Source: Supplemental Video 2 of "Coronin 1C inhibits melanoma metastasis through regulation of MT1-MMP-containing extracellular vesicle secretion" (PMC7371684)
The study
The authors delete Coronin 1C, an F-actin-binding protein, in a mouse model of PTEN/BRAF-driven melanoma and in cells derived from it, and test what this does to tumour growth, metastasis, cell movement and matrix degradation.

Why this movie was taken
It is one of a set comparing spheroids of three related mouse melanoma lines in 3D collagen: Null (no Coronin 1C, isolated from a brain lesion), Rescue (Null cells re-expressing Coronin 1C-GFP at about the endogenous level) and OE (more than twice that level). This file shows Rescue. One spheroid, made by the hanging-drop method, is embedded in 1 mg/mL rat tail collagen. Single panel, greyscale: a maximum intensity projection of a confocal stack (51 planes across 200 µm). The cells carry TdTomato and Coronin 1C-GFP; which signal is displayed is not stated. The printed clock (hours:minutes) runs from 00:00 to 16:48, about 18 min per frame. The bar's length is not given for the movie; it is 100 µm in the matching figure stills.

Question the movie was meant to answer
Do Rescue cells move out of the spheroid into the surrounding collagen, and if so how and how fast?

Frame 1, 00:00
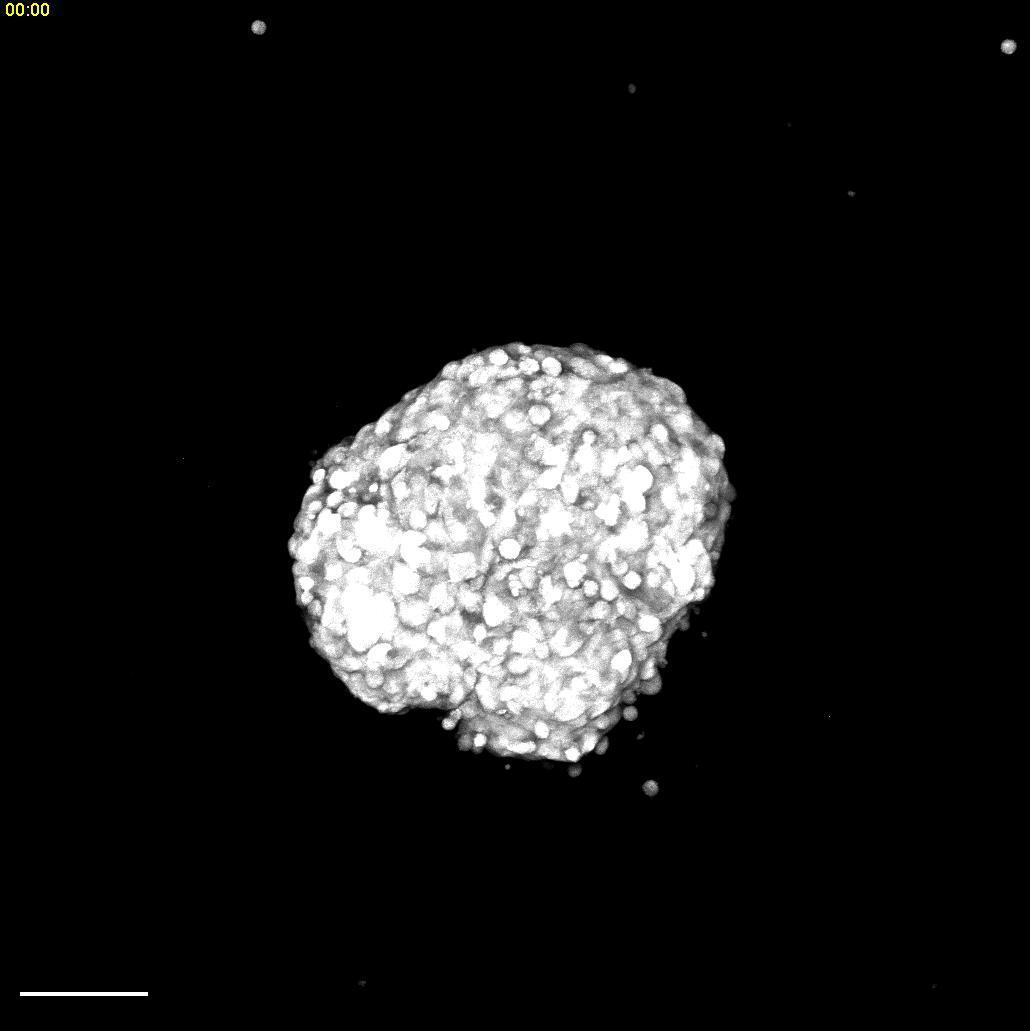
The melanoma cells form a compact aggregate, held together by cell-cell adhesion and embedded in a soft collagen gel that the microscope does not show. To leave, a surface cell must grip collagen fibres through integrins, extend an actin-driven protrusion, pull its body and nucleus through the pores with actomyosin force, and loosen its hold on neighbours. It may also cut fibres with matrix proteases, although a 1 mg/mL gel is fairly open. Coronin 1C binds F-actin and, in other cells, helps control Arp2/3 and cofilin turnover of branched networks and Rac1 delivery to the membrane. Restoring it to Null cells tests whether near-normal levels support invasion; that answer needs the Null and OE movies alongside.

At the start, invasion has not visibly begun. The spheroid, roughly 340 µm across if the bar is 100 µm, has a sharp edge made of rounded or flattened cells, with no spikes or elongated cells reaching into the gel. A cleft at its lower margin probably marks lobes that have not fully merged. The few round cells nearby were probably shed during embedding, so they should not be counted as invaders. Brightness varies between cells, but with the displayed label unstated and much of the signal saturated, it cannot be read as Coronin 1C level.

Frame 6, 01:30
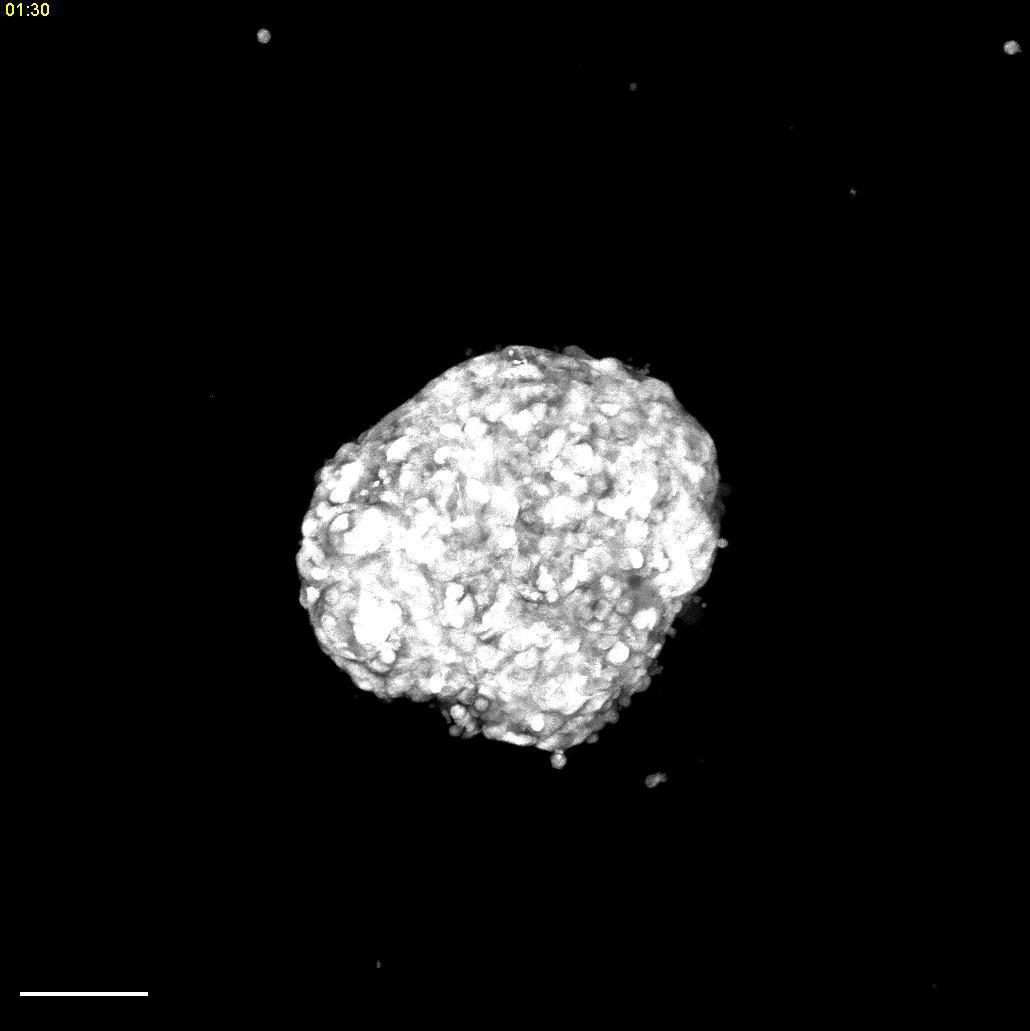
The melanoma cells are tightening the aggregate rather than leaving it. The spheroid's width falls about 4% in 90 minutes, roughly half of it by 00:36, the cleft at its lower margin becomes slightly shallower, and round cells that bulged from the surface give way to flatter ones lying along the edge. Cell-cell adhesion and cortical actomyosin tension would do this together, by enlarging contacts and pulling the lobes into one body. Flattening could also reflect surface cells starting to spread on collagen, and a slight rotation or settling could account for part of the narrowing.

No cell or strand yet reaches into the gel. The round cell now joined to a small point on the lower rim was already beside it at the start, so it is not an escapee. The isolated cell nearby has changed from round to elongated, which suggests that single cells here can begin to deform. The small rounded bodies along the edge are probably loose or dying cells.

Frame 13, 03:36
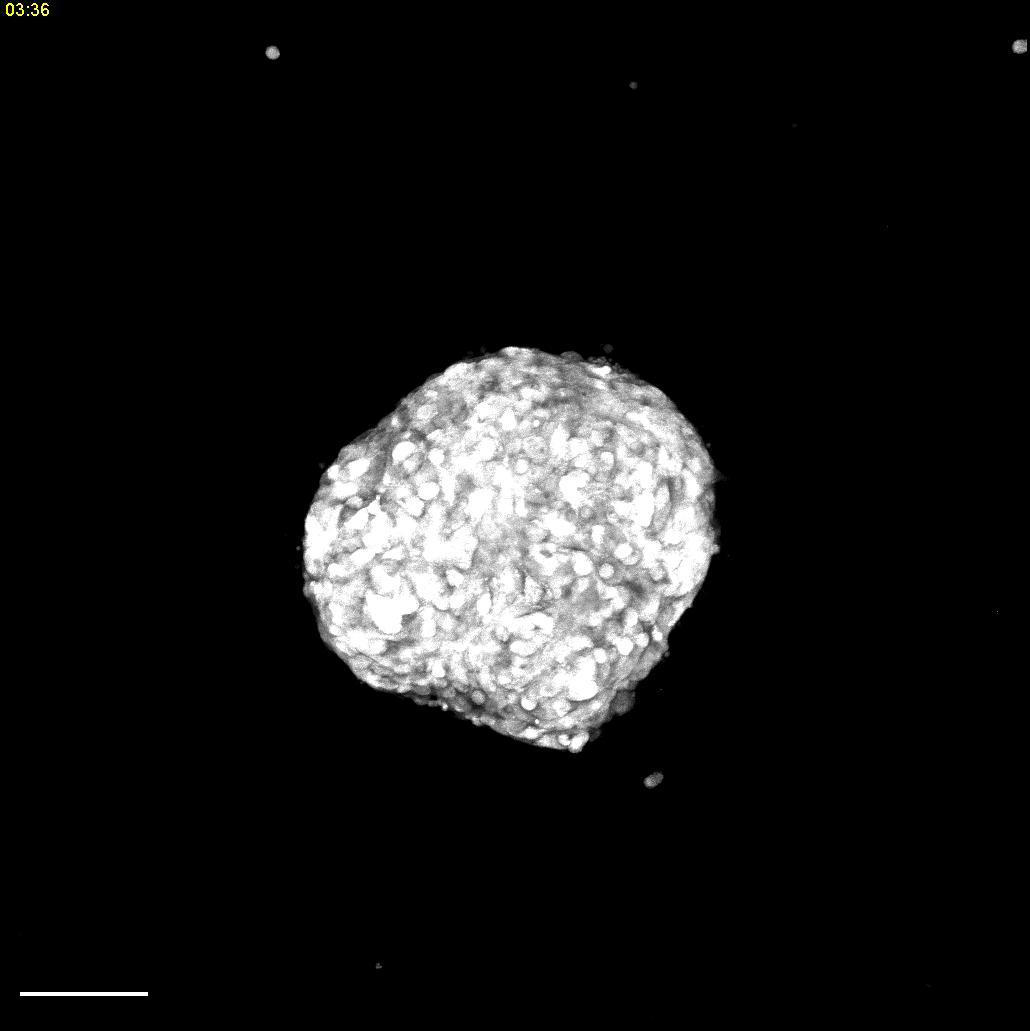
The melanoma cells are still consolidating the aggregate, and invasion has not begun. The cleft on the lower margin has opened into a nearly straight edge, while the spheroid's width falls only another 2-3%, so the cells are now mainly filling in its outline rather than shrinking it. Most of the filling comes between about 02:24 and 03:00, when the round cells in the cleft flatten into the rim and the one hanging below appears to be drawn in. Adhesion and cortical tension probably drive this, as in other aggregates that round up like a liquid drop. Bright cells in the body keep changing places and shape, so the cells are motile but still held together.

The isolated cell beside the spheroid has shortened to an oval without travelling, so its earlier elongation did not lead to migration. A distant round cell shifted roughly 14 µm toward the spheroid while another moved away. Without visible protrusions, either could be crawling or drifting with the gel.

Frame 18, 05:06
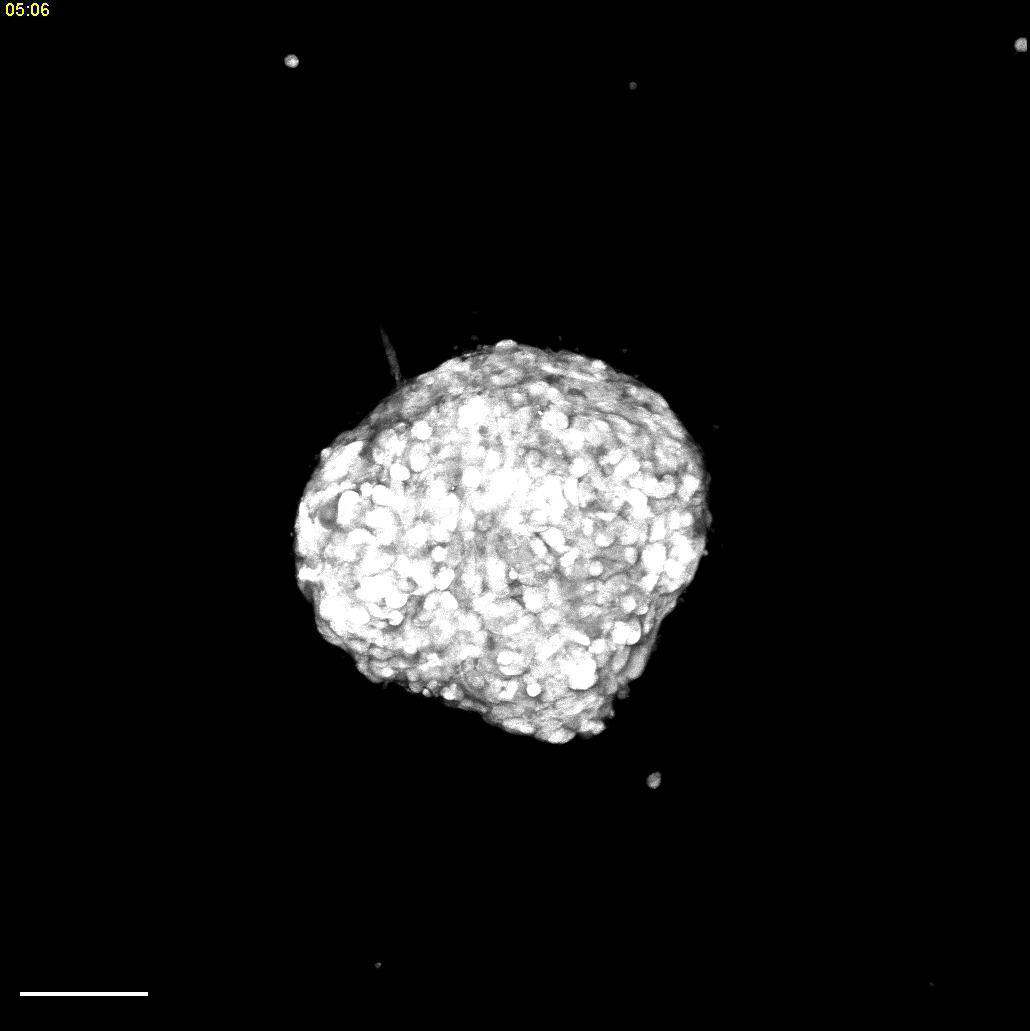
The first melanoma cell is now reaching into the collagen. From a faint bump on the upper-left shoulder at 04:12, a thin, tapered extension about 20 µm long stands out at 04:30 and reaches 42 µm by 05:06 (bar taken as 100 µm), roughly 35-40 µm/h. Actin polymerisation probably drives it, with integrins holding fibres so that it persists instead of collapsing. It could be a protrusion or the front of a spindle-shaped cell sliding out. No nucleus can be resolved and its base still meets the spheroid, so this is the start of invasion, not an escape. It does favour elongated, single-cell exit over a collective strand.

Elsewhere the aggregate holds together: its width is almost unchanged, but the last of the lower hollow keeps filling, so rounding goes on while overall shrinkage slows. The dim round cell on the lower-right edge is no longer visible, probably absorbed or hidden. The distant round cell travelled another 17 µm or so while a nearby speck stayed still, which makes bulk gel drift less likely and crawling more likely.

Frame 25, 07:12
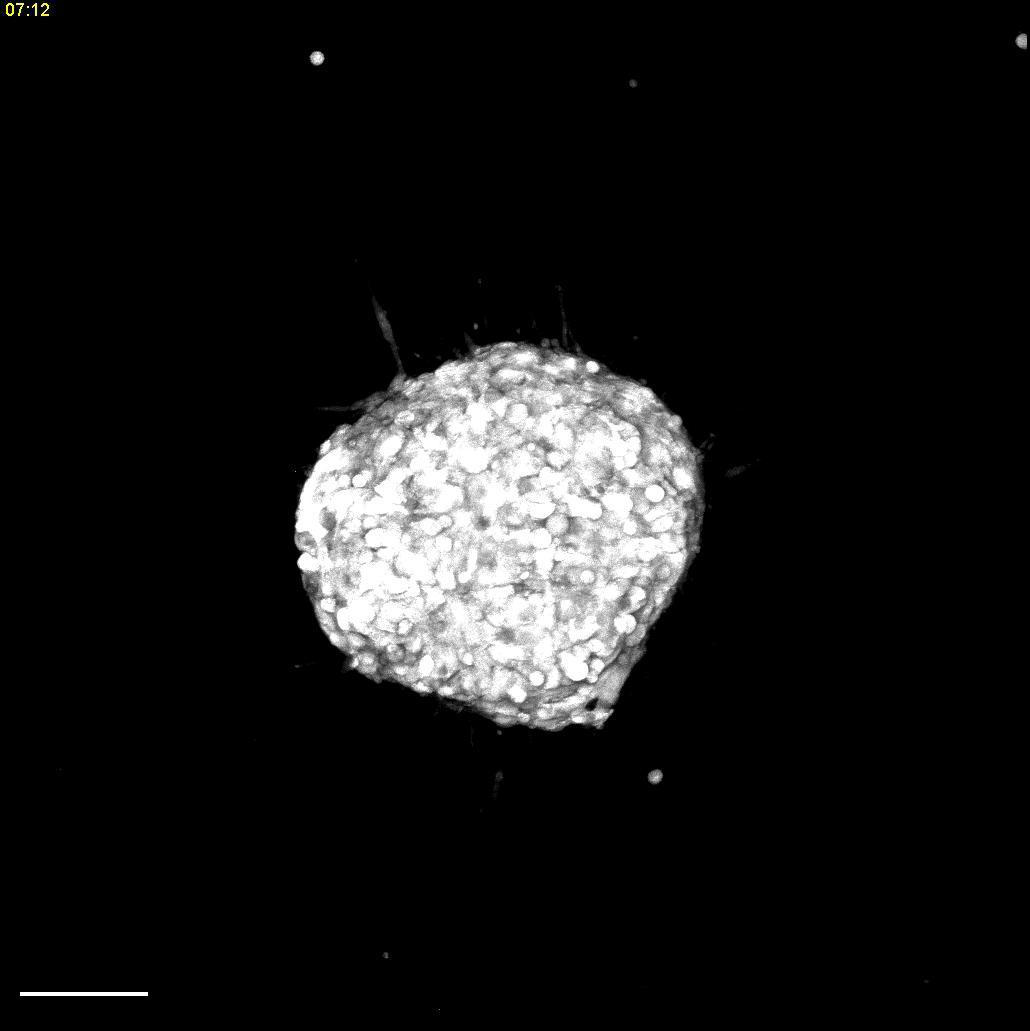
Invasion has begun at several sites, as individual thin cells rather than a cohesive strand. The first invader now looks more like a spindle-shaped cell sliding out than a bare protrusion. Its bright front paused near 42 µm until about 06:00 while its shaft thickened, but faint specks on the same line, about 70 µm out at 05:24 and 95 µm at 05:42, suggest that a fine leading process was already far ahead. A continuous process reaching roughly 90 µm is clear by 06:54, ahead of a swelling that is probably the cell body. A narrow tail still meets the spheroid. This sequence fits mesenchymal movement: the front grips collagen, then actomyosin pulls the body through.

A second process leaves the left shoulder from 05:24 and others leave the top from about 06:18. By 06:36 faint elongated bodies lie outside the right and lower edges. A faint process at the lower rim at 06:18 suggests that the lower cell left there; the right-hand exit was not clearly seen. At the lower-right corner, rounded cells give way to a smooth, stretched surface, suggesting spreading under tension.

The distant round cell made most of its 19 µm shift in the last 18 minutes, so the earlier case for steady crawling is weaker.

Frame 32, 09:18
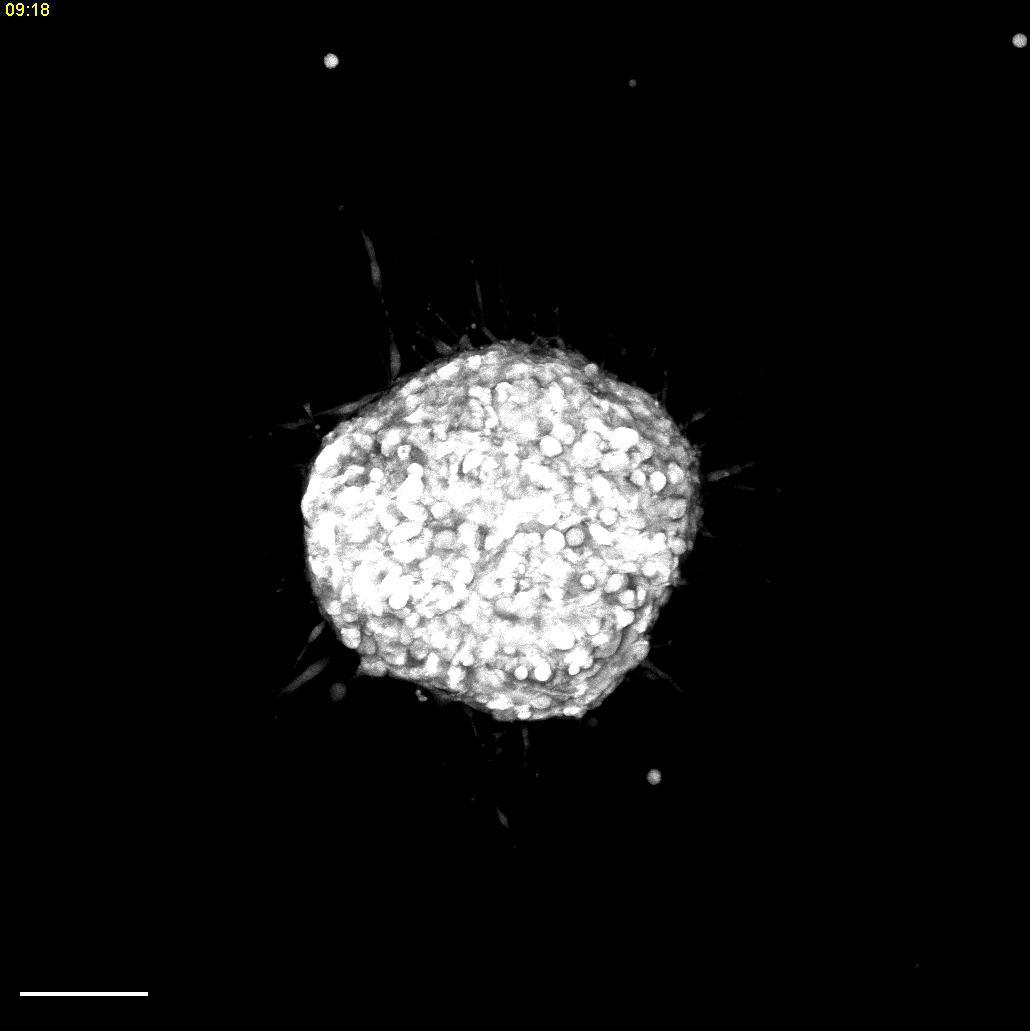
The melanoma cells are now invading around most of the spheroid, as separate spindle-shaped cells in a stop-and-go cycle. The first invader's body moved about 40 µm outward, mostly before 08:24, then slowed while a fine leading process reached ahead at 09:00. By 09:18 the thin shaft had faded but a speck still marked the tip, within about 10 µm of its earlier place. This suggests the front probes and grips collagen before actomyosin advances the nucleus. A second elongated body lies behind it on the same line, perhaps using fibres the leader aligned or a widened track; contact between the two cells is also possible.

At the lower left, processes appear from about 07:30 and spindle bodies follow by 08:24. Beside them an oval cell also leaves, from 08:06, but has rounded up by 09:18, so not every cell that comes out keeps a migrating shape. Below, a separated cell moved about 30 µm outward, then also paused, so it is truly migrating.

The gap and point at the lower right have been pulled in, and the spheroid narrowed about 2%. That supports tension there, but weakens the earlier suggestion of spreading. The core therefore stays cohesive while its surface releases individual cells.

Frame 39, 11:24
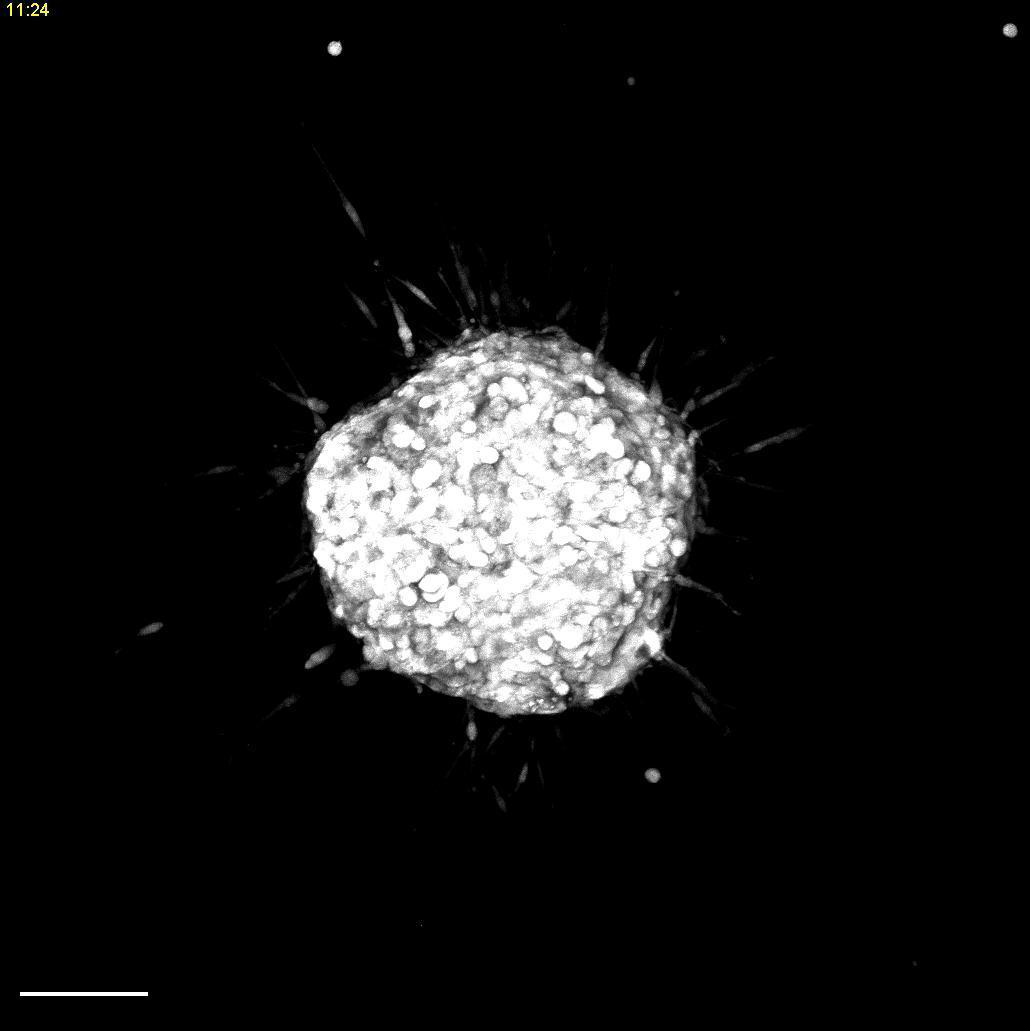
The melanoma cells are now leaving from nearly the whole surface, still mostly as separate spindles, and their speeds differ widely. The first invader's fine leading process reached far out by 09:54. Its tip, visible only at times, was still within about 20 µm of that point at 10:48-11:24, while the body advanced about 45 µm over the interval (roughly 20 µm/h), supporting anchor-then-pull movement. A clear gap now lies behind it, so it has probably detached. The cell behind it stayed near the rim, which weakens the track-following idea.

At the lower left, what appears to be one cell travelled about 125 µm (60 µm/h), fastest after 10:12. Beside it, a thick spindle at 10:30 resolves into two cells by 10:48-11:06: a dim front cell moves outward and a bright rear one stays near the rim. They may be daughters of one division or two cells that had overlapped. The round cell next to them moved about 13 µm inward, more than the spheroid's own 5 µm shift, so traction may be pulling local collagen toward the spheroid.

From about 10:12, a bright knot persists at the lower-right margin with processes fanning out, possibly a shared exit point. A short chain cannot be excluded there.

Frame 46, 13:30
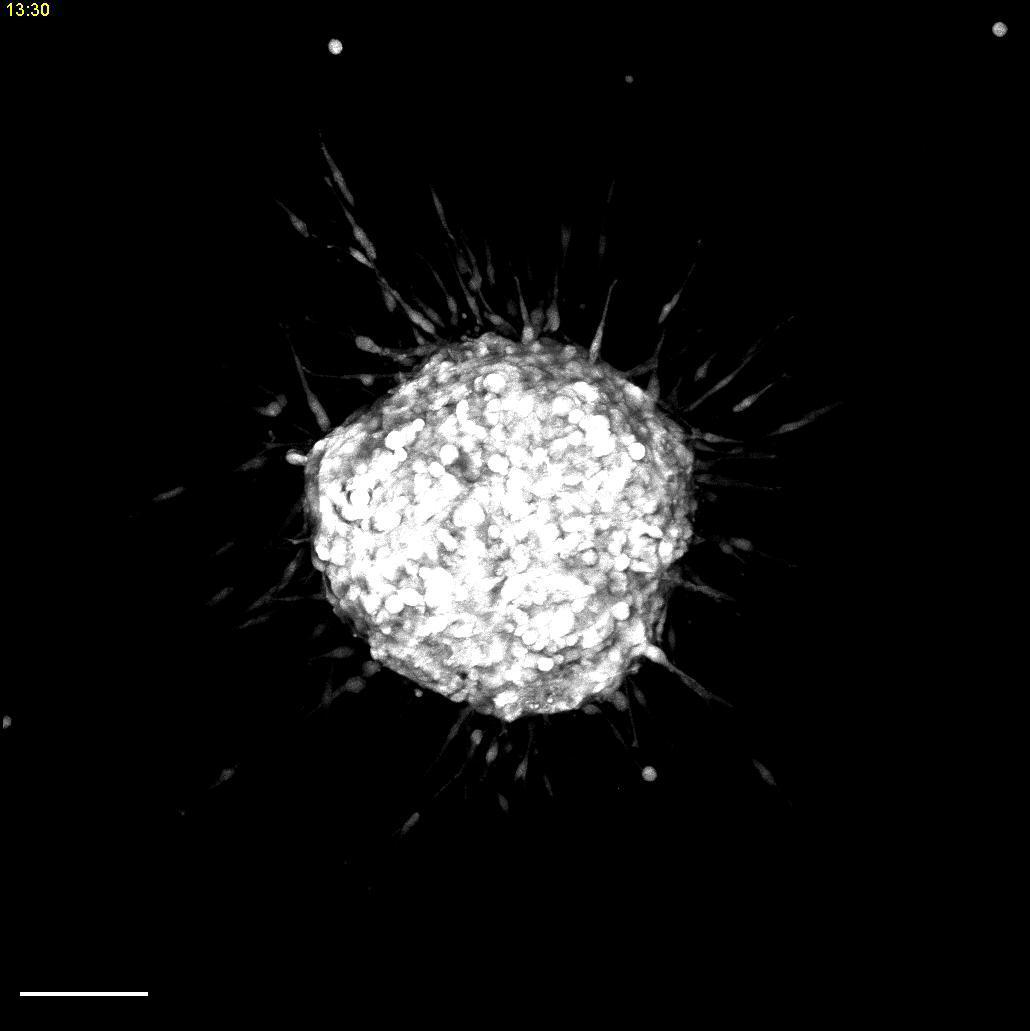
The melanoma cells now invade as a broad radial wave, and some follow one another. Behind the first invader, bodies that were near the rim have moved out along its line, forming a loose file about 170 µm long back to the spheroid. I earlier called track-following weakened; this revives it, probably along fibres the leader aligned or a widened path, though lasting cell-cell contact cannot be excluded.

Within the file, a rounded body at 12:00-12:18 is followed by a bright V-shaped one at 13:12 and by two separate spindles at 13:30. A cell may have divided on the move, or overlapping cells may have parted. The leader's body barely moved until 12:00, sent a fine process ahead by 12:36, then advanced only about 25 µm, repeating the anchor-then-pull cycle more slowly. The fast lower-left cell instead travelled almost continuously, about 135 µm (65 µm/h), and is leaving the field. Other spindles managed 15-35 µm/h.

At the lower-right knot, one spindle moved about 70 µm outward and is now separate, while a tapered process still spans the exit. This supports a shared exit point used by single cells in turn. The spheroid's width is unchanged, so the core remains cohesive.

